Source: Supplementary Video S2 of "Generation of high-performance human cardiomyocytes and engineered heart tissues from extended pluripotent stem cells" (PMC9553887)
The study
The authors work with human extended pluripotent stem cells (EPSCs), converted from conventional pluripotent lines without feeder cells. They test whether EPSCs can be directed towards heart muscle cells by modulating Wnt signalling, and how the resulting cells compare with those from ordinary iPSCs or ESCs.

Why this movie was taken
It documents one variant of the pretreatment step. EPSCs derived from the human iPSC line WTC were kept for 2 days in RPMI 1640 with B27 (plus insulin), FGF2 and TGFβ, in place of the commercial medium mTeSR1. They then received CHIR 99021 (Wnt activator) from day 0 for 48 h, and IWR-1 plus IWP-2 (Wnt inhibitors) from day 3 for 48 h. The culture was filmed on day 15. Single panel, apparently transmitted light, with no fluorescent marker mentioned. The label reads "EPSWTC-CM FGF2+TGFβ" (CM, cardiomyocyte). Frame interval, playback speed and scale are not given.

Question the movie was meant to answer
What does the culture look like on day 15 after this pretreatment, and does it show any contractile activity; if so, where and with what timing?

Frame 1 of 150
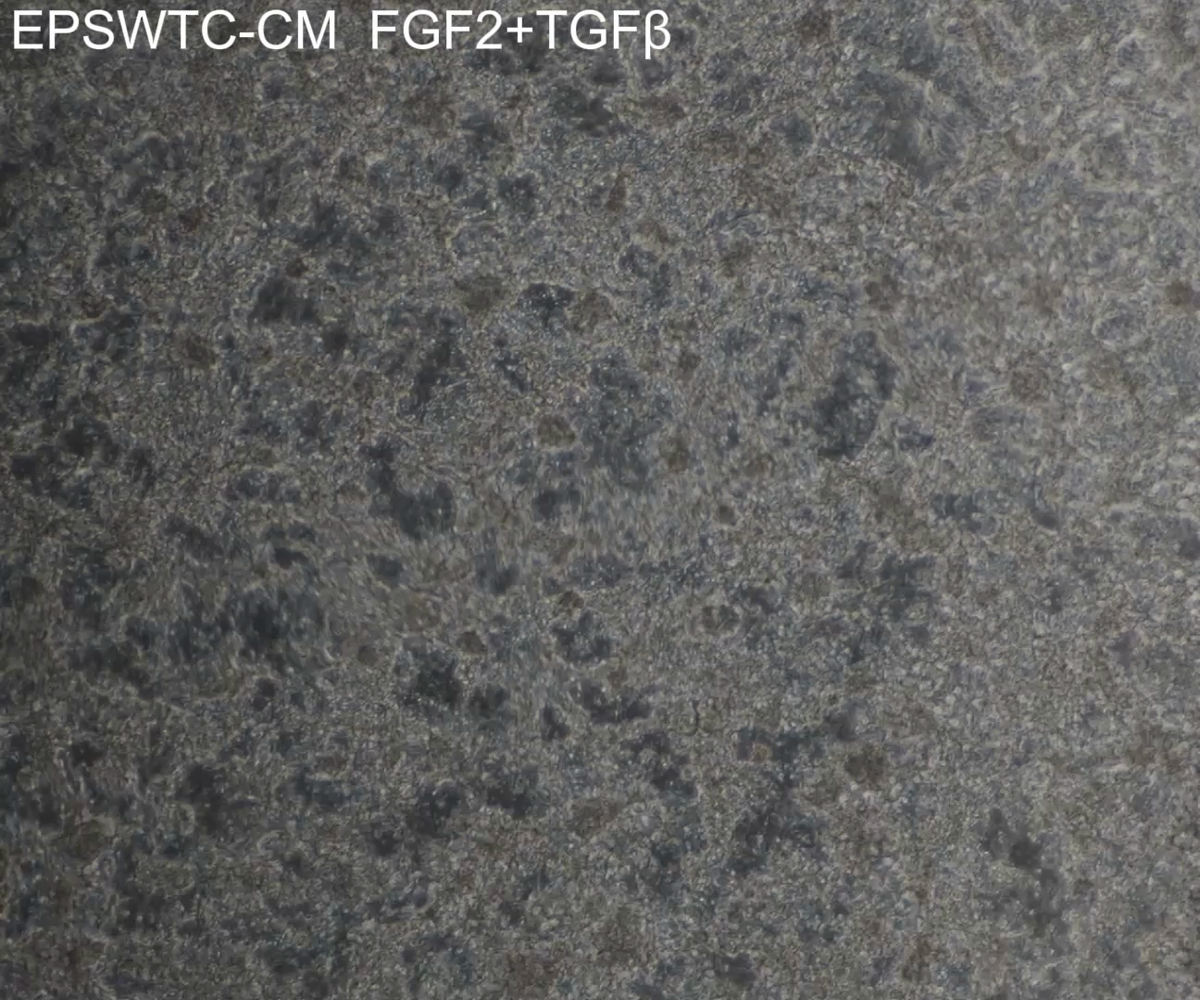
By day 15 these EPSC-derived cells have grown into a confluent, partly multilayered sheet, which is unlabelled, so contrast comes only from cell density, thickness and refraction. Fine-grained, tightly packed cells run almost without gaps between scattered denser or raised patches and small compact, brownish clumps, probably piled-up cells or dead material. Morphology alone cannot say which of these cells are cardiomyocytes.

In other pluripotent cultures, CHIR activates Wnt/β-catenin signalling and pushes cells into mesoderm; IWR-1 and IWP-2 then block Wnt and let cardiac progenitors form. Their cardiomyocytes beat spontaneously: membrane depolarisation admits Ca²⁺, the sarcoplasmic reticulum releases more, and sarcomeres shorten. Gap junctions pass the depolarisation on, so coupled cells pull together and drag their neighbours. FGF2 and TGFβ normally support the primed pluripotent state, so the pretreatment probably moves EPSCs towards a state that can answer the CHIR pulse. The movie tests whether a contractile tissue resulted.

A single frame cannot show beating. Between the patches in the middle of the sheet, however, the texture is drawn into fine parallel streaks while nearby regions stay granular. This could be tissue caught moving during the exposure, or simply aligned elongated cells; displacement that reverses and repeats would favour contraction.

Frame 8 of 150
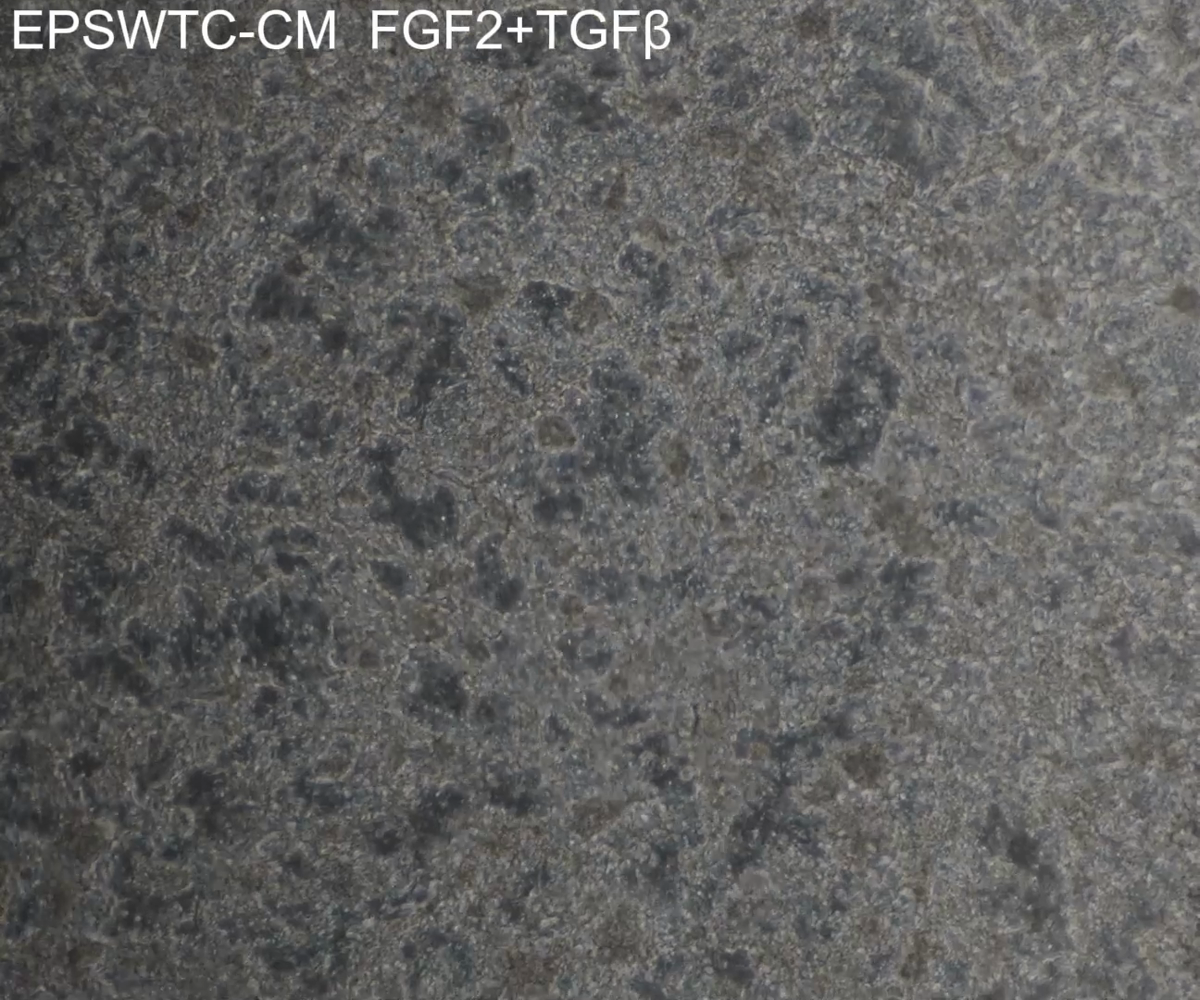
A band of contracting tissue crosses the middle of the sheet and moves on into its lower part, as activation passing through coupled cardiomyocytes would make it do. Cells in the middle and just below it shift quickly downward, by nearly 1% of the field's height, while dense patches in the lower sheet are first drawn up toward them. The tissue between is squeezed, so it is probably shortening actively. Drift of the dish would carry everything the same way.

Behind the band, patches in the upper sheet creep slowly back upward, as relaxing cells would when stretched again. The streaks seen at the start accompany the fastest displacement and move down with it, so they are motion blur and not permanently aligned cells, though video compression may exaggerate them.

Electrical spread through gap junctions would explain the order, but mechanical pulling between linked cells could contribute and voltage is not recorded. Only one passage has been seen, so rhythm is unproven.

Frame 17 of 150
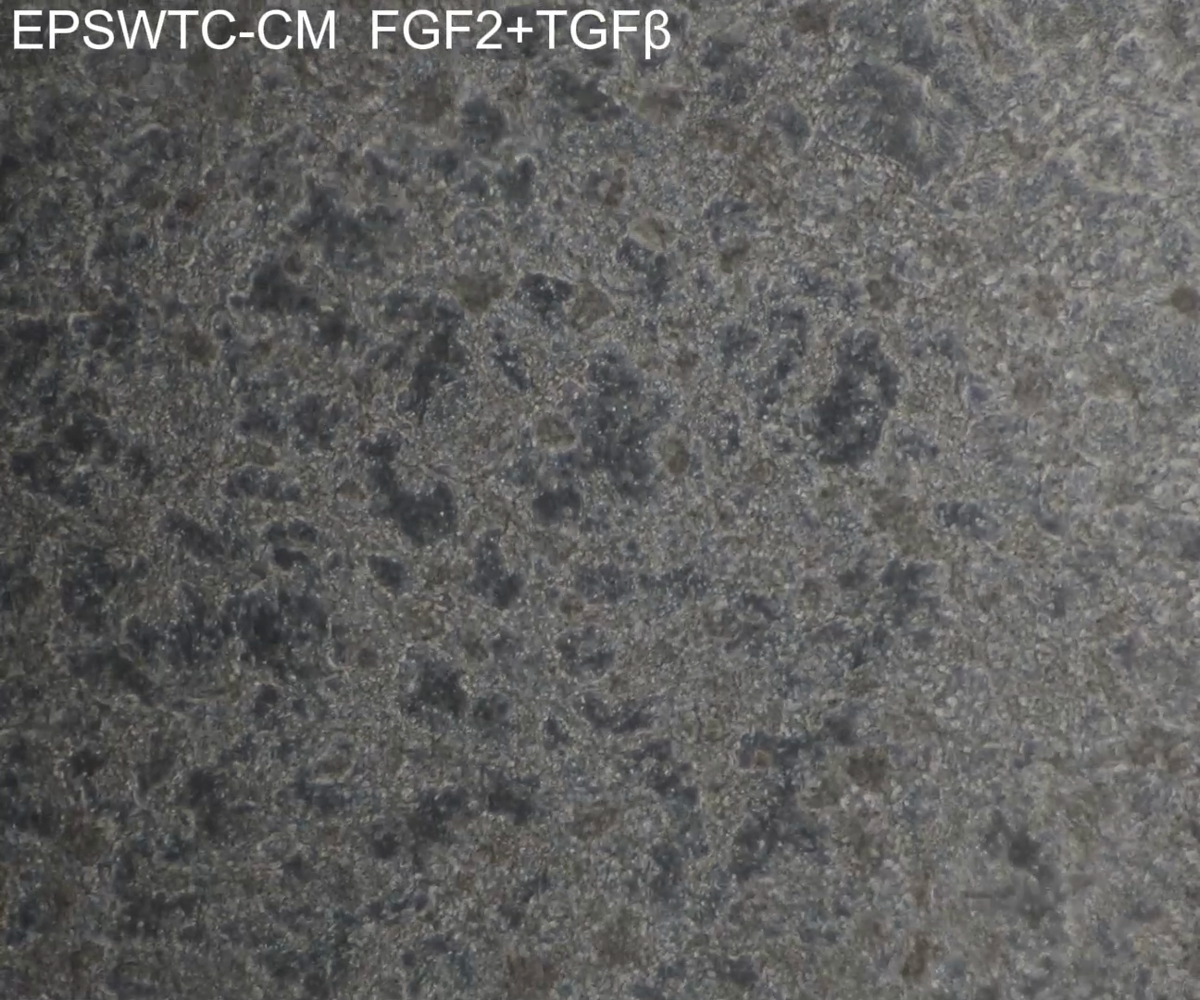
The contraction reaches the lower sheet and then its lower right corner, while the tissue it has left behind lengthens again. Patches at the bottom of the sheet, which had been drawn upward, reverse and move down as the band arrives. This sequence of pull followed by reversal fits cells that are first stretched toward contracting neighbours and then shorten or are carried along themselves.

The upper and central tissue does not rest. Its dense patches glide upward, slowly at first and then faster, by roughly 0.7% of the field's height. Relaxation of their own sarcomeres, as Ca²⁺ is pumped back into the sarcoplasmic reticulum and out of the cell, would let them lengthen, but the acceleration suggests that they are also being pulled, probably by cells contracting beyond the upper edge.

At the end, cells in the extreme upper left reverse downward, while the lower right corner is still contracting. Different regions are therefore in different phases of the beat, and the sheet as a whole has no common diastole.

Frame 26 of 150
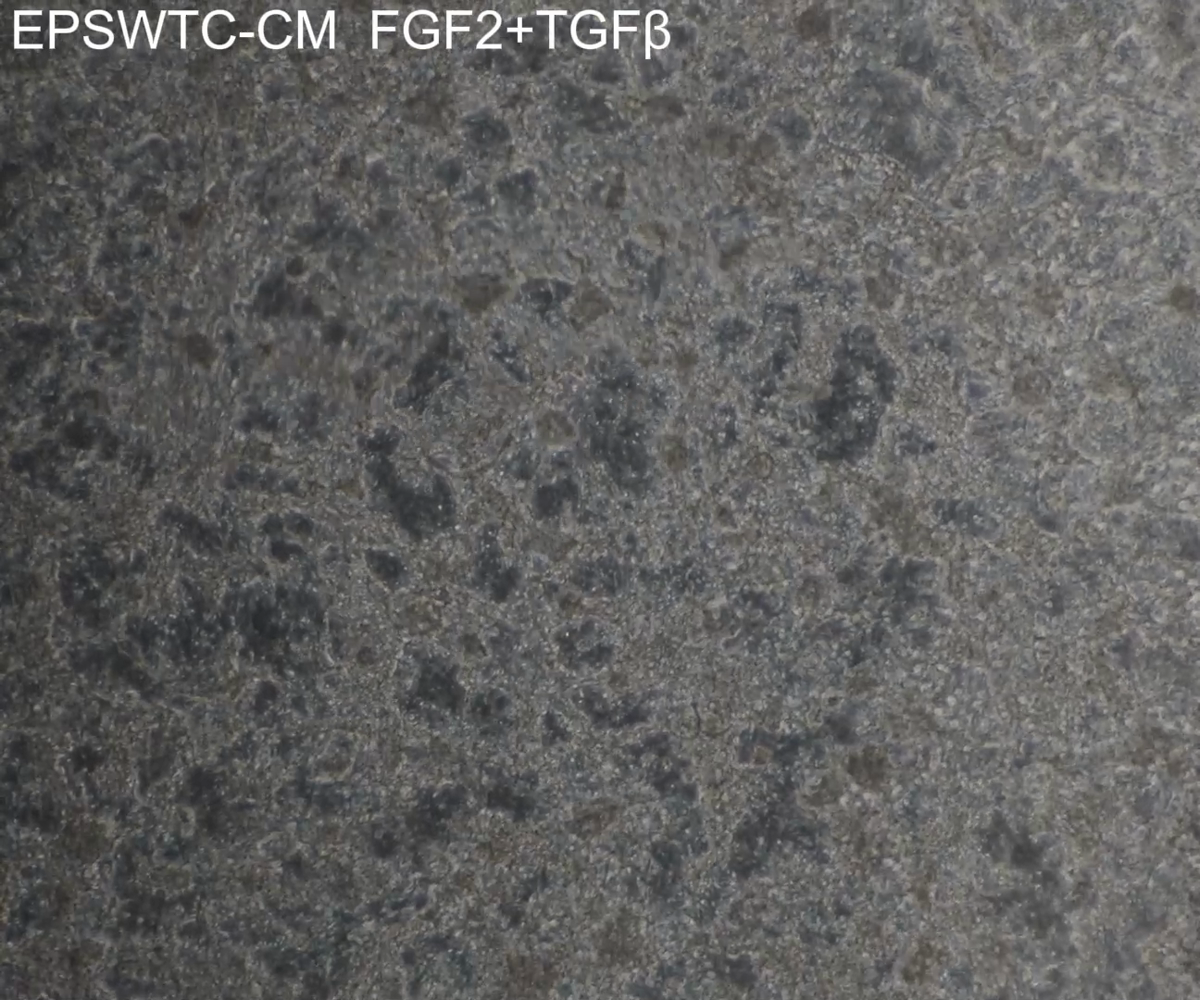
A second wave of contraction enters from the upper left and spreads into the upper central patches, as if cardiomyocytes there were being activated in turn. The patches nearest the upper left reverse first and drop by about 1% of the field's height. The upper central ones keep rising until about frame 21, then drop quickly as the band reaches them. Ahead of it, the middle and the tissue below are still being drawn up, so the tissue at the band is compressed from both sides. A dark clump in the upper left darkens as the squeeze arrives and fades afterwards, perhaps because the sheet briefly thickens there.

The first wave is meanwhile finishing in the lower right corner, whose dense clump moves down. The right edge moves less than the upper sheet but is also drawn upward. Two waves at once in different places rule out a shared jolt of the dish.

Rising before the rapid reversal fits passive stretch followed by active shortening. The orderly spread suggests conduction, although only mechanics is visible. Two waves do not yet establish a rhythm.

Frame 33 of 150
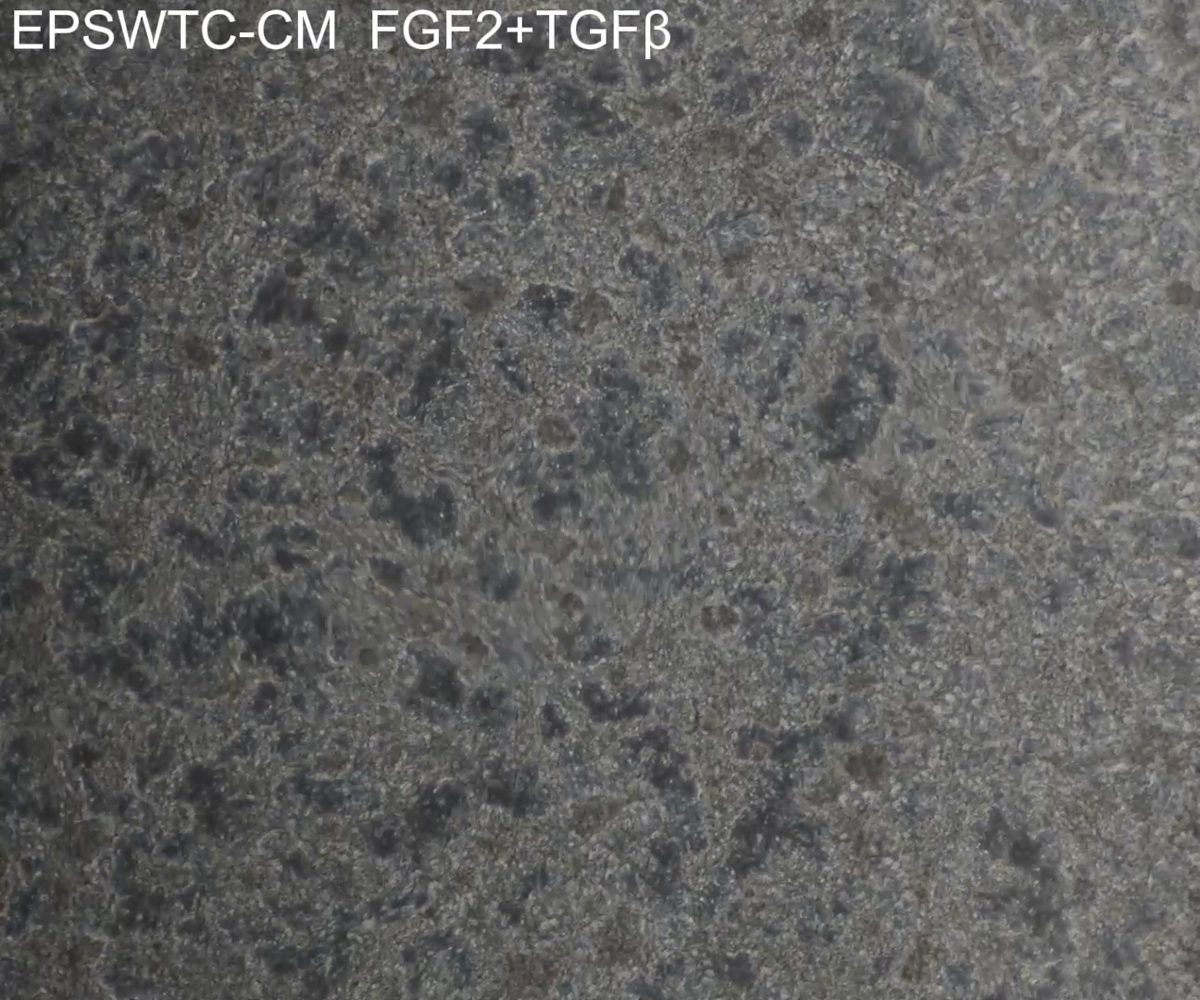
The second wave of contraction sweeps through the middle of the sheet, as expected if activation passes from the upper cardiomyocytes to those below. The upper central patches, the left flank and the middle all shift down by about 0.6–0.8% of the field's height, while tissue below the centre, the lower sheet and the right edge are drawn up by about half as much. The compressed band between these opposing movements is where cells are shortening. Its front is oblique, reaching the left side lower down than the right.

The fine streaks return to the same central tissue as at the start and again follow the fastest movement. The upper left has meanwhile stopped moving down, so the band has passed it.

The sheet now looks much as it did near frame 2, about 31 frames earlier, with the same tissue moving the same way. That strengthens the case for repeated beating, but one interval cannot establish regularity. Line-by-line camera readout is completed within a single frame and could not spread a displacement over many frames.

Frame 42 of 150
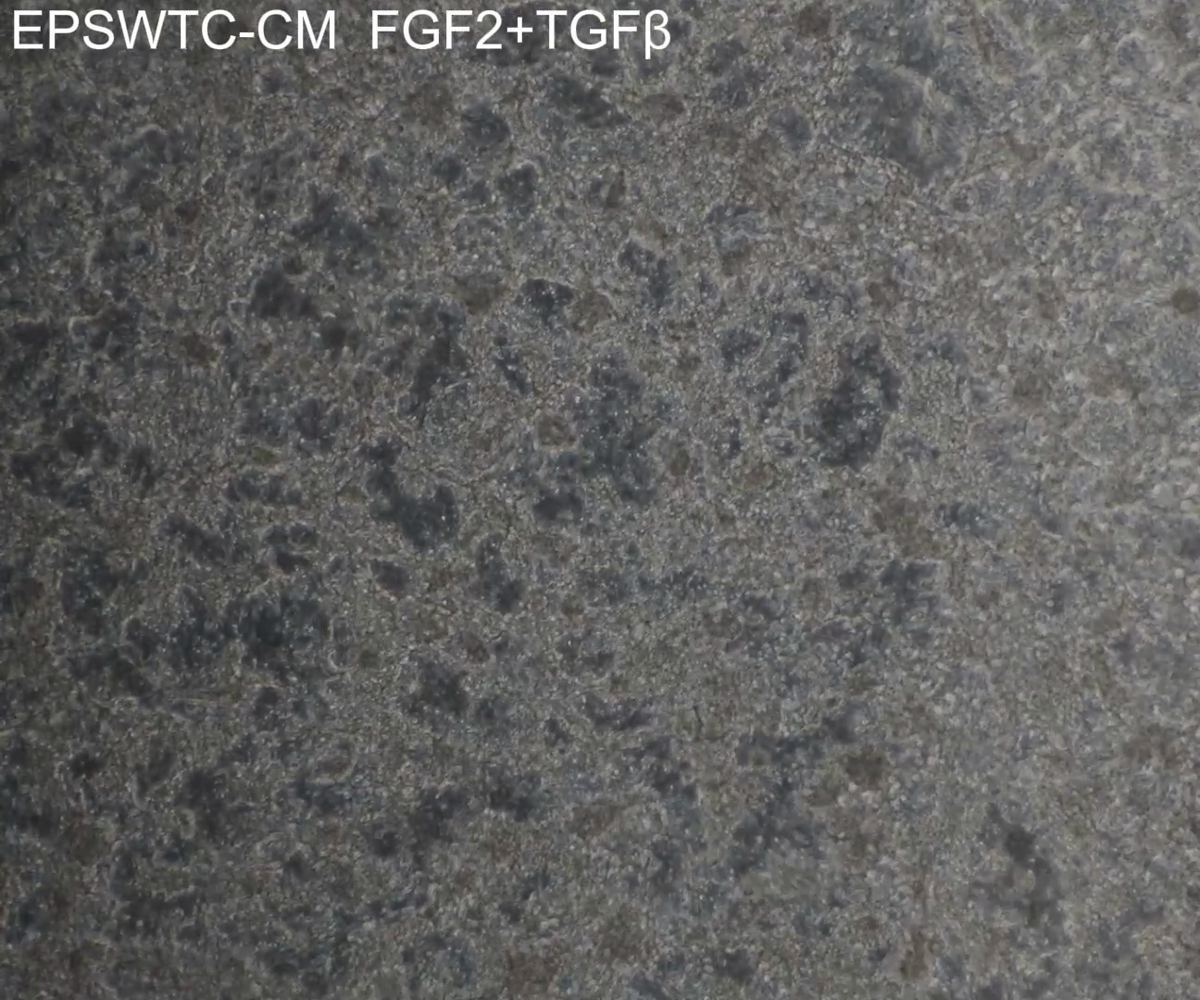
The second wave leaves the middle and runs into the lower sheet, while the tissue behind it relaxes. Cells below the centre shift down by about 1% of the field's height, and those at the lower left follow. The lower right is instead drawn up toward the approaching band, then waits to be reached. The squeezed zone lies between them, so this downward movement belongs to active shortening at the front and is not simply recoil of the middle.

Upstream, patches in the upper sheet creep back upward and the tissue there lengthens. In cardiomyocytes this return follows removal of Ca²⁺ from the cytosol, and here it is several times slower than the shortening that preceded it. The sheet's attachment and its neighbours' pull probably help set that pace.

The lower sheet clearly takes part, as it did in the first wave, so the contractile region is not confined to the upper and central tissue. The blur again moves down with the displacement, which makes video refresh an unlikely source of the order.

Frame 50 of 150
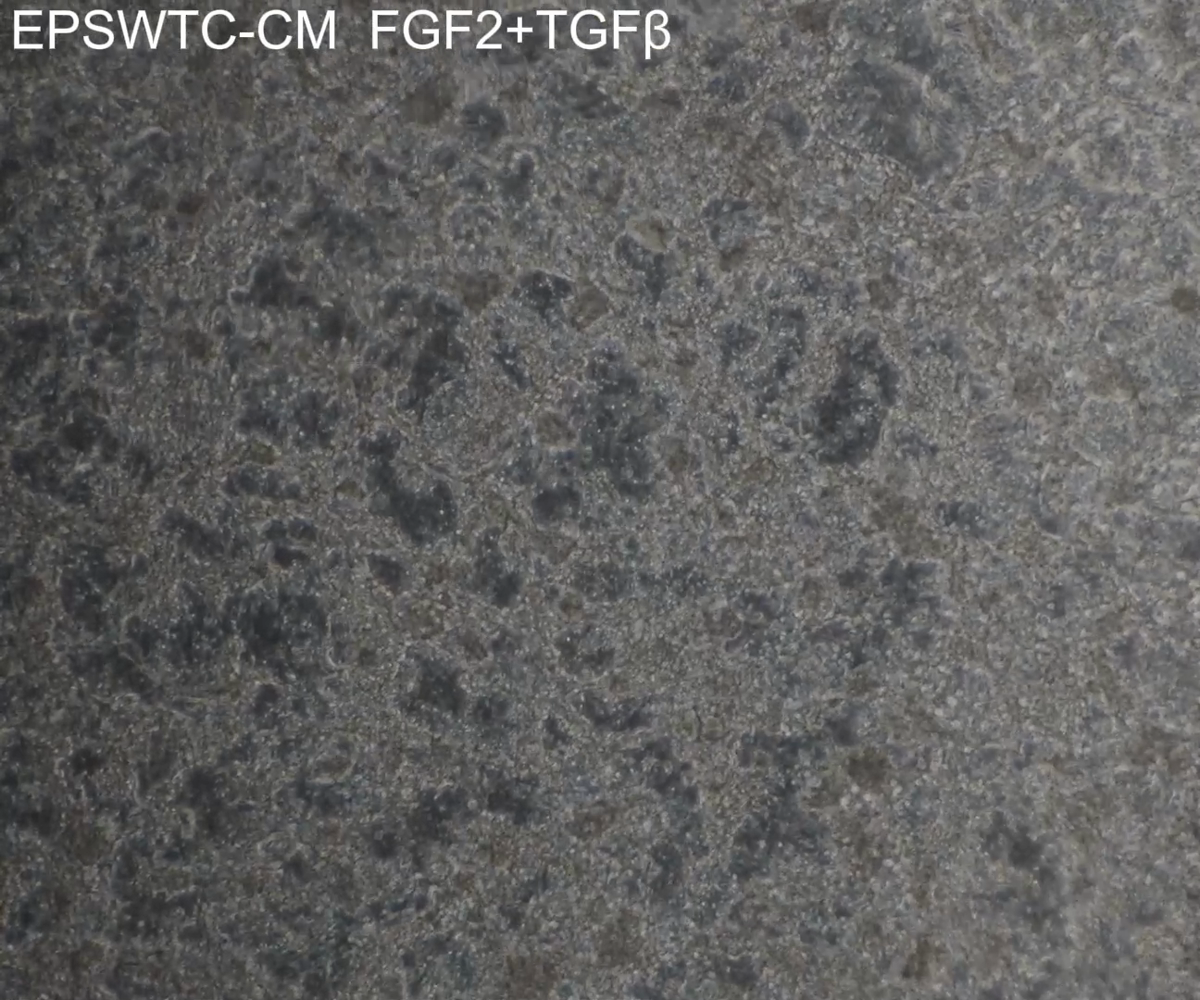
As the second wave runs out through the lower right, a third enters the upper left, so the sheet again holds two waves in different phases. Dense patches at the bottom and lower right, previously drawn upward, now move down by about 0.5–0.7% of the field's height as the band reaches them. The upper central patches glide upward by about 0.8%, accelerating late, as stretched tissue would when cells beyond it contract. In the last few frames the uppermost left patches reverse downward, which marks the arrival of the new front.

The uppermost left tissue also reversed this way near frame 17, about 31 frames earlier, the same spacing as between the two crossings of the middle. Entry at the same place and the same interval makes repeated beating the best reading.

The upward glide comes before the local squeeze. It is therefore probably passive stretch during the cells' relaxed phase, with the pull coming from upstream, although elastic recoil of the tissue below cannot be excluded from motion alone.

